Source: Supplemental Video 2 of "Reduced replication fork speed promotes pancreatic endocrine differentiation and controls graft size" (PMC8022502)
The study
The authors differentiate human pluripotent stem cells toward insulin-producing cells in culture, add compounds that interfere with DNA replication or the cell cycle, and test what this does to differentiation, growth and function. The main compound is aphidicolin (APH), a DNA polymerase inhibitor.

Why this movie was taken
It is one of six live-imaging movies (Videos 1-6) following insulin-GFP in progenitor clusters with or without APH, starting on differentiation day 15, when APH was added. The cells are most likely the MEL1 human embryonic stem cell line with GFP reporting insulin expression (green). Neither the caption nor the frames say whether this file is control or APH-treated. Single panel, 20x, one green channel; the printed label reads Beacon 5 of 6, apparently the imaging position. The printed clock runs from 00:00:21 to 102:30:07 (h:min:s) at interval 206 of 217, about 30 min per interval. No scale bar is visible.

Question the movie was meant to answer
Does insulin-GFP signal change in the cells over time, and if so when, where and how strongly?

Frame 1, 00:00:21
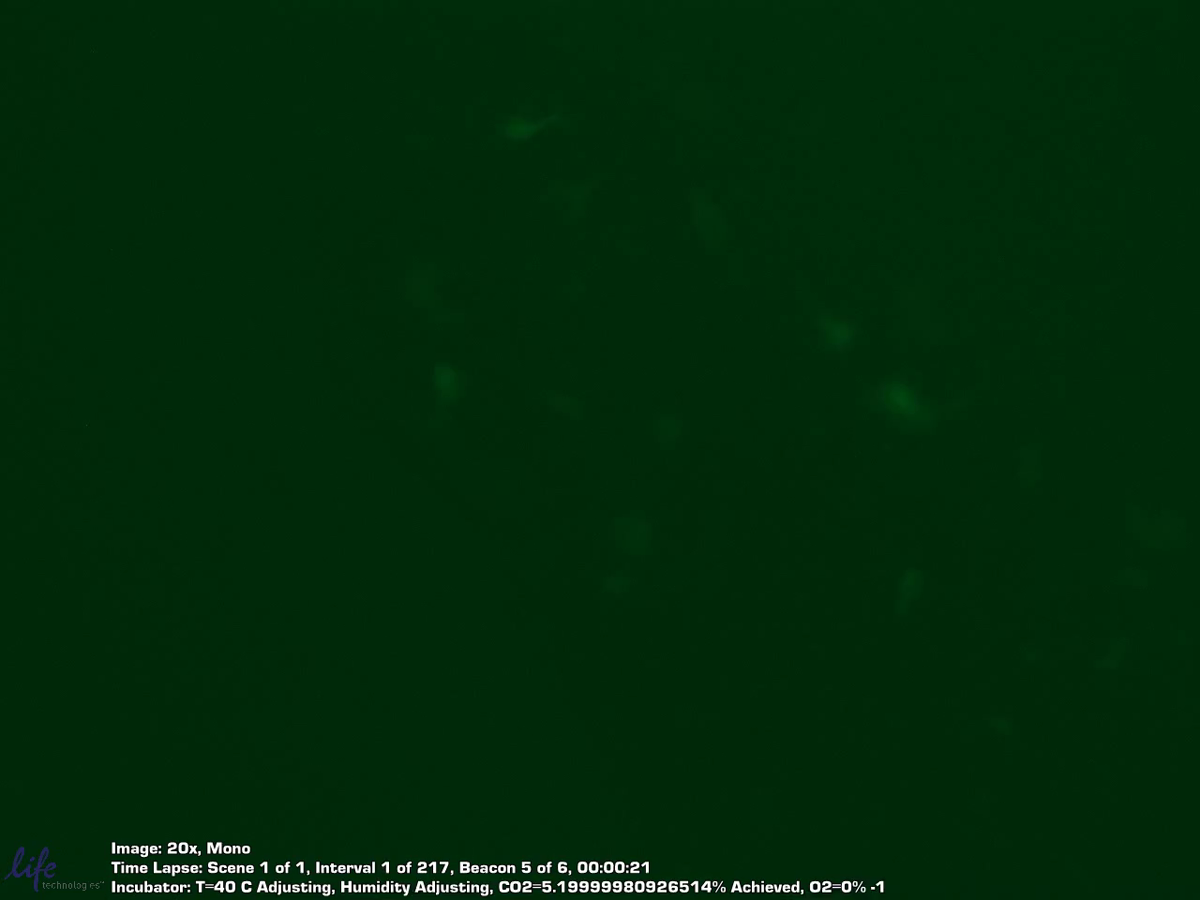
Human stem cells, guided in culture to the pancreatic progenitor stage, are here at the point where some become endocrine. In other work, progenitors carrying PDX1 and NKX6.1 briefly switch on NEUROG3, largely leave the cell cycle, and then activate hormone genes, including insulin. GFP reports that last step: a cell lights up once its insulin gene is active and enough GFP has accumulated, so the signal lags behind commitment and does not measure insulin secretion. Progenitors that have not switched on insulin are probably present but invisible in this single channel.

The experiment asks whether slowing DNA replication alters this step. Aphidicolin blocks replicative DNA polymerases and stalls cells in S phase, which could favour cell-cycle exit and differentiation, or simply stop progenitors from multiplying. Which condition this file shows is unknown.

At the start, insulin expression is sparse and weak. Roughly a dozen or so dim cells lie scattered through the field, with only a few clearly brighter, including one drawn out into a tapered shape. The uneven brightness suggests that cells enter the insulin program individually rather than in step, although blurred cells may look dim partly because they lie out of focus within a thick cluster.

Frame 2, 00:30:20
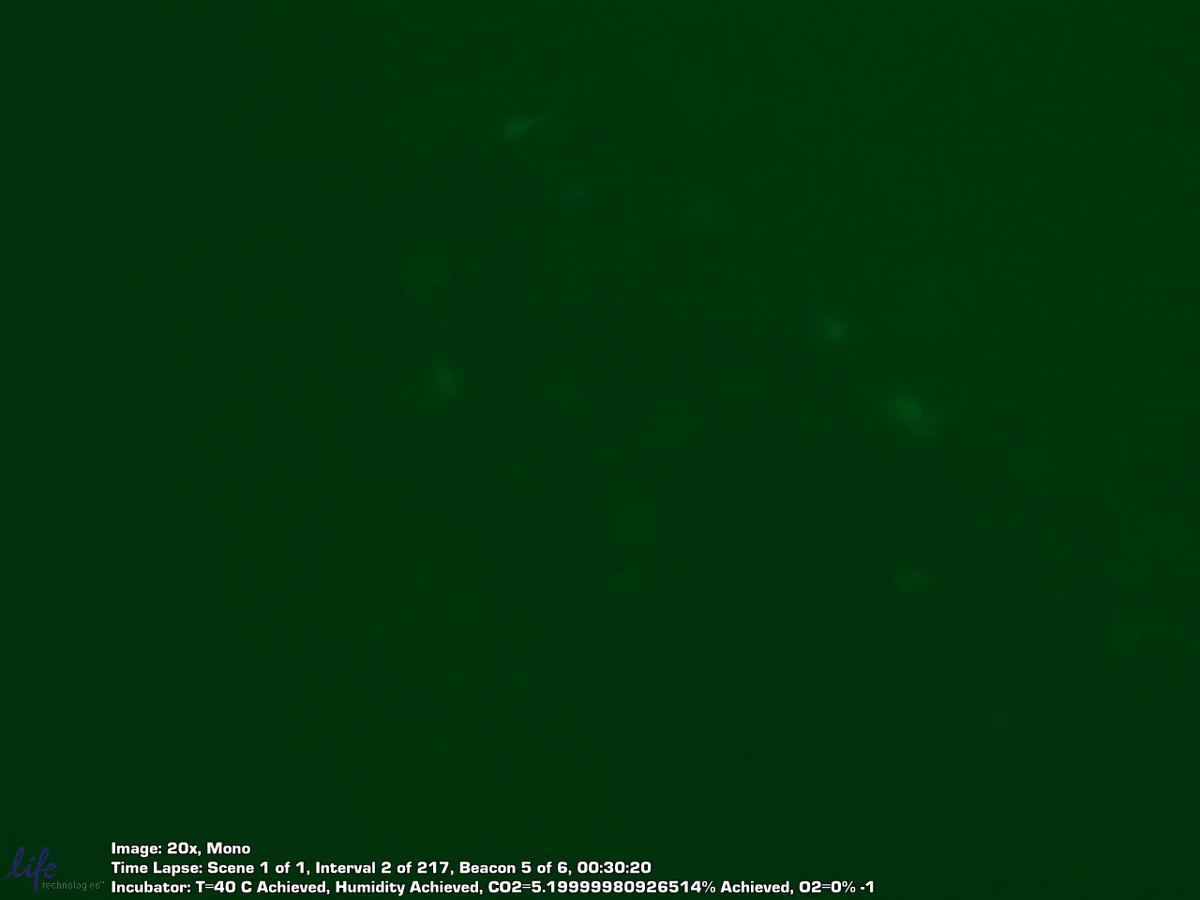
Insulin expression has not measurably advanced in this half hour: the same few cells carry most of the insulin-GFP, and no new cell has clearly lit up. That is expected, because a newly activated cell must transcribe, translate and fold GFP, then accumulate enough to be seen, which generally takes hours. The faint, even rise in background spans empty areas too, so it does not report insulin gene activity.

The cells are not completely still. The tapered cell keeps its thin extension, while a dim cell below the brightest pair changes from upright to lying crosswise. It has probably reshaped or turned as it adjusts its contacts with unlabelled neighbours, though a focus shift while the chamber settles could contribute. It is too early to see any effect of aphidicolin, if it is present.

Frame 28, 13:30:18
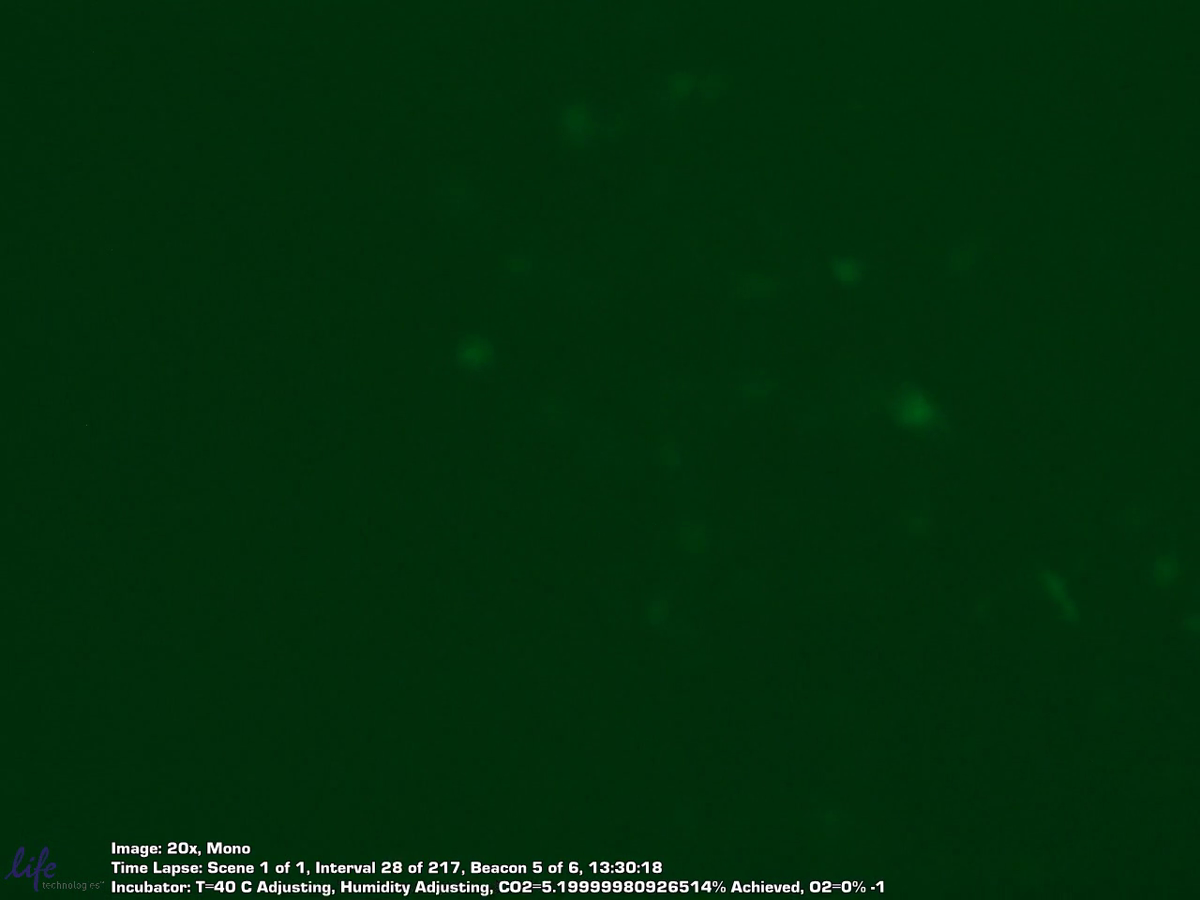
Over these 13 hours the insulin-expressing cells mostly move and reshape, while the number of them barely rises. The dim cell below the brightest pair travels steadily away, covering several cell widths and ending stretched out, while the brightest cell nearly holds its place. Unequal movement like this points to the cells themselves and makes a settling chamber a less likely cause of that cell's earlier turn. The upper cell of the pair also shifts away. The tapered cell probably lost its extension within the first three hours, though its identity is uncertain among nearby dim cells. In the embryonic pancreas, new endocrine cells remodel their adhesions and actin as they leave the epithelium and cluster; a similar program may operate here.

Insulin-GFP remains confined to a few cells. A faint patch near the former tapered cell appears by about 9.5 hours and persists, either new insulin expression or a cell entering focus. Brightness in the established cells fluctuates without a clear climb, so no aphidicolin effect can be inferred.

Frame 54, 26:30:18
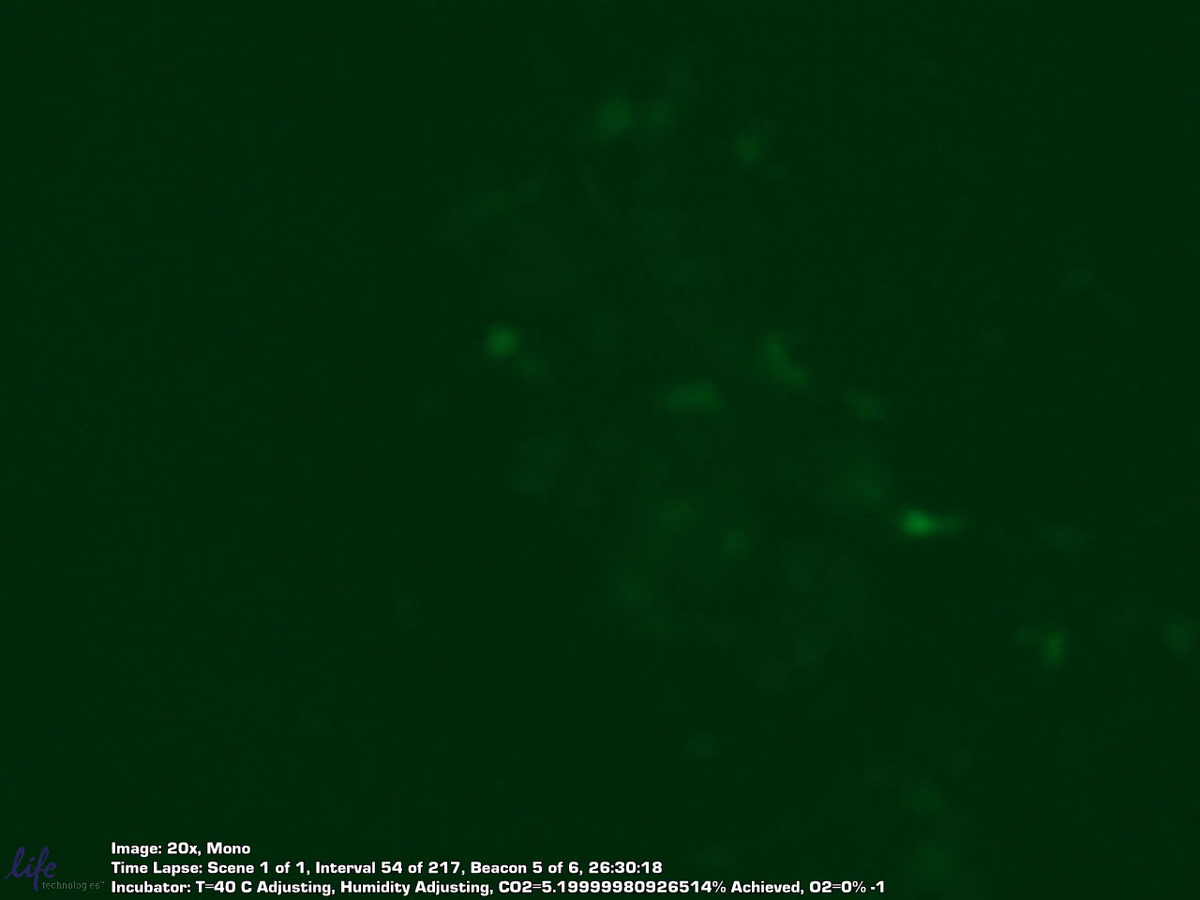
More cells now appear to be switching on insulin. From about 18 to 20 hours, faint insulin-GFP patches accumulate among the established cells and persist, filling a region that was nearly blank at 13.5 hours. Empty areas do not brighten, so this is not rising background. The gradual, scattered onset fits cells crossing the detection threshold one by one. Many had probably committed before filming began, since reporter signal lags NEUROG3. Some blurred patches may instead be cells rising toward focus as the cluster reshapes. Without a matched condition, the increase cannot be credited to aphidicolin.

The brightest cell, which had held its place, elongates and drifts slowly until about 22 hours. At 24.5 hours a sharp, compact cell stands at its lower end while a hazy body stays behind, so the cell has either pulled free of a neighbour beneath it or given way to a second cell coming into focus. The compact cell then heads toward the lower stretched cell two to three times faster. At 26.5 hours it carries a thin process on its leading side, as expected of an actin-driven protrusion. Its sharper glow may reflect compaction or focus rather than more insulin expression. The isolated bright cell on the opposite flank barely moves, arguing against whole-cluster drift.

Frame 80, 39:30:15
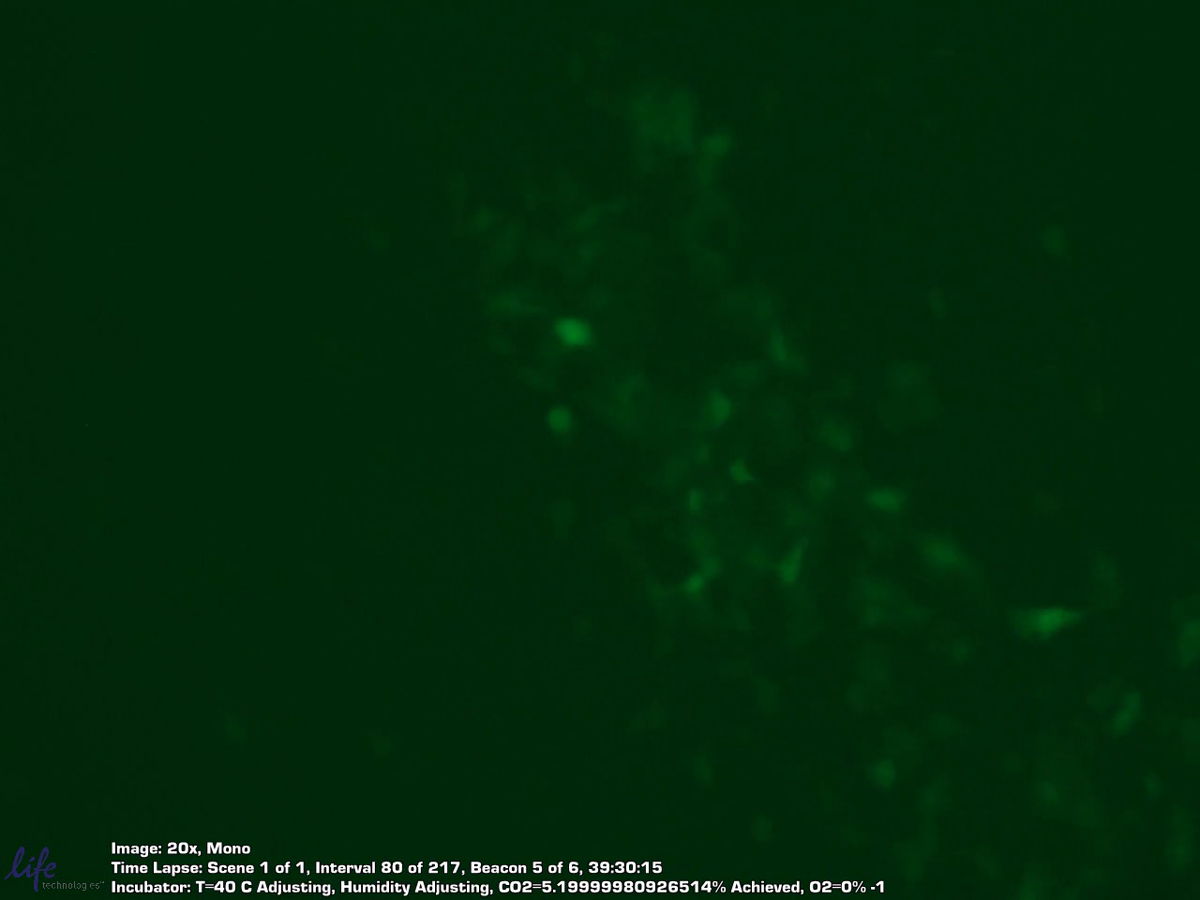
The insulin-expressing population is now clearly larger: the faint patches resolve into several dozen separate cells, about 70 against fewer than 30 at 26.5 hours, occupying a broad diagonal band between the old flank cells. Part of this step comes suddenly, between about 27 and 29 hours, when many cells sharpen together while the total insulin-GFP hardly changes, so that part is mostly better focus. The total then more than doubles by 39.5 hours and more cells stay visible, which supports real recruitment into the insulin program. Most stay dim, consistent with recent or weak activation.

The migrating cell advances until about 28.5 hours, then thins into a spindle that holds its place or pulls back slightly until 32 hours. It advances again until about 36 hours, then nearly stops and shortens, a stop-and-go rhythm fitting cycles of adhesion and traction. Around 33 to 35 hours several neighbours behind it stretch along the same line, perhaps guided by a shared cluster edge or matrix.

On the opposite flank, two compact, rounded cells stand out late. The brighter one gathers from a dim streak within about an hour, too abruptly for GFP accumulation alone, so compaction or focus is likelier. Rounding could precede division or death, but neither is visible.

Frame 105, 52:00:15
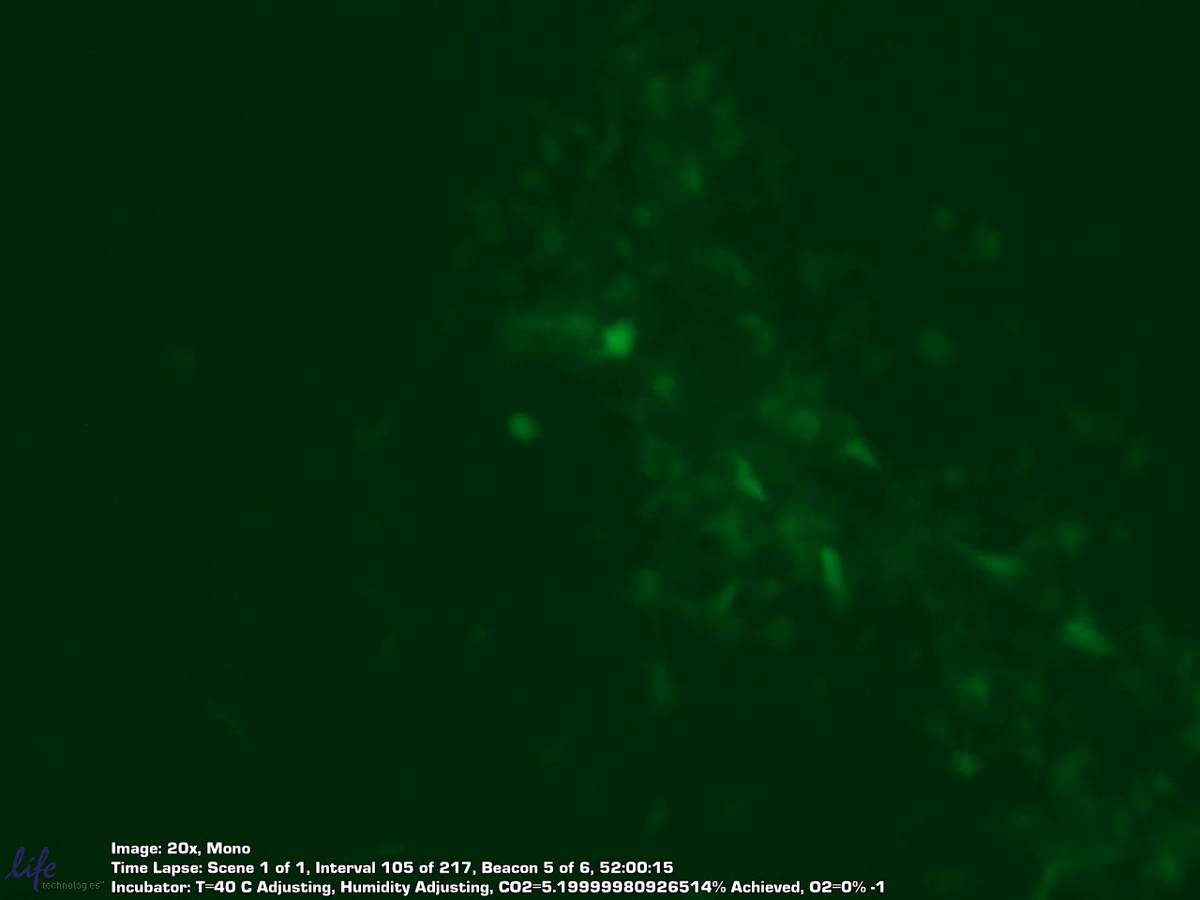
The insulin-expressing population keeps growing at much the same pace: about 70 separate bodies become roughly 100, and total insulin-GFP doubles. Recruitment is clearest in the upper part of the band, where hazy signal at 39.5 hours becomes many small, separate cells, and in its centre, where dim cells crowd together. Scattered dim cells also appear beyond the band on its far side. Empty areas stay dark, so this is not rising background, though changing focus prevents an exact count. Most cells remain dim, which suggests new entrants more than a few cells strongly raising insulin expression.

The former leading migrator has nearly stopped, advancing about one cell length. Neighbours behind it creep along the same diagonal, stretching into spindles and shortening again, which strengthens the idea of a shared edge or matrix track.

On the opposite flank, the rounder cell stays round until about 48 hours while drifting slightly outward, then briefly becomes pointed at 48.5 and 51.5 hours. Mitotic rounding usually lasts about an hour, so division is now unlikely; it may be loosely attached and starting to spread. Its brighter neighbour looks two-lobed by 41.5 hours, then elongates and compacts without daughters clearly separating, so adjoining cells remain possible.

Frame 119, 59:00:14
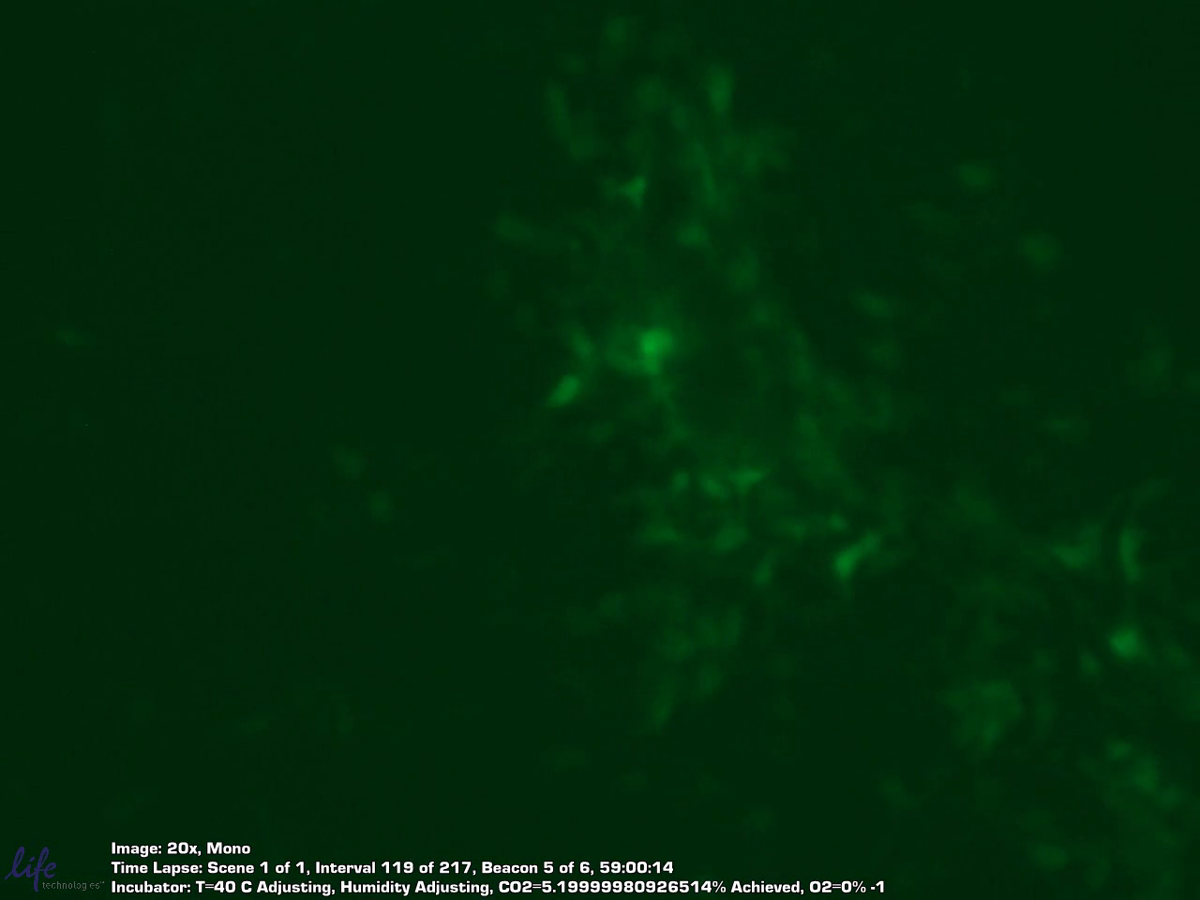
The insulin-expressing cells mainly rearrange over these seven hours, with little clear growth in their number. The band loses its simple diagonal outline, grows a lobe downward, and by 59 hours about a fifth of the detectable cells lie outside the area it covered at 52, so cells are probably spreading out as well as changing shape. Many stay dim, and brightness varies with focus, so neither stronger insulin expression nor an aphidicolin effect can be inferred.

The rounded flank cell commits to spreading: it elongates by 53 hours, becomes a spindle by 55.5, then swings upward toward its brighter neighbour by 56.5. It gathers up at 57 hours and stretches along a new axis by 59. Repeated reshaping with net travel fits a living, adherent cell renewing its grip through actin remodelling, not one dying or dividing.

The brighter neighbour extends downward at 56.5 to 58 hours toward a dim cell, then looks compact again, perhaps after probing a contact. Within the band, one spindle shortens, then reorients obliquely, while the former leading migrator creeps onward. Cells increasingly outline a dark central area, which could contain insulin-negative progenitors, a cavity, or out-of-focus tissue.

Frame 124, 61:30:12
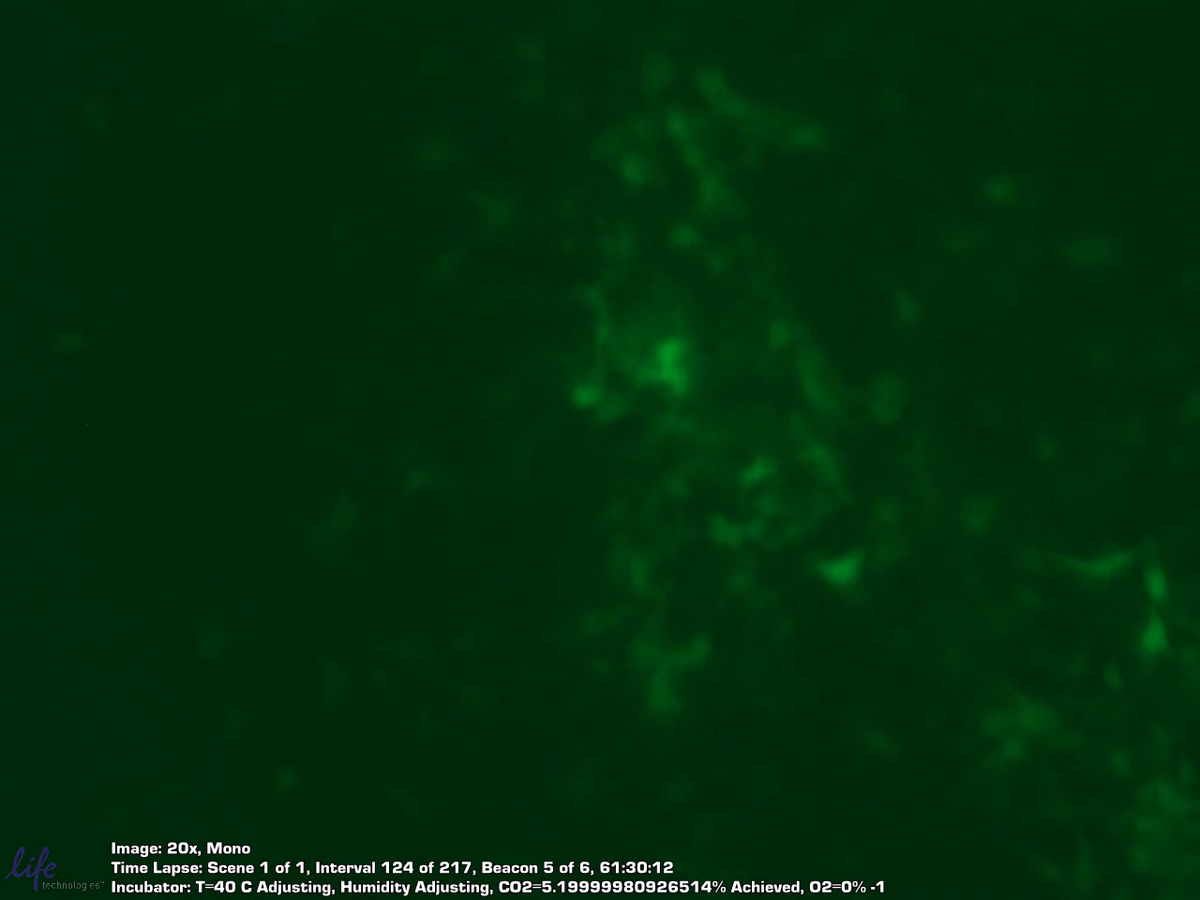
The insulin-expressing cells keep renewing their contacts, with no clear recruitment over these two and a half hours. Faint patches on the open side of the cluster at 61.5 hours are blurred and could reflect focus.

The flank cell that had stretched at 59 hours shortens, lies crosswise at 60, and is nearly round by 60.5. It then becomes irregular again, so this looks like another extend-and-retract cycle. Its brighter neighbour lengthens downward from 59.5 hours and looks two-lobed by 61, which keeps adjoining cells possible. The oblique spindle in the band flattens, stretches strongly at 61 hours, then contracts into a wedge with little net travel, probably because actomyosin contraction pulls against adhesions that hold.

At the far end, the former leading migrator sits just below another bright cell, almost end to end with it. The elongated cell that followed the migrator along the diagonal now stretches toward that upper cell, its tip nearly touching by 61.5 hours. In other work, endocrine cells aggregate through cell-cell adhesion and matrix signals [PMC10482429]; whether these cells adhere is unknown. The dark central area persists.

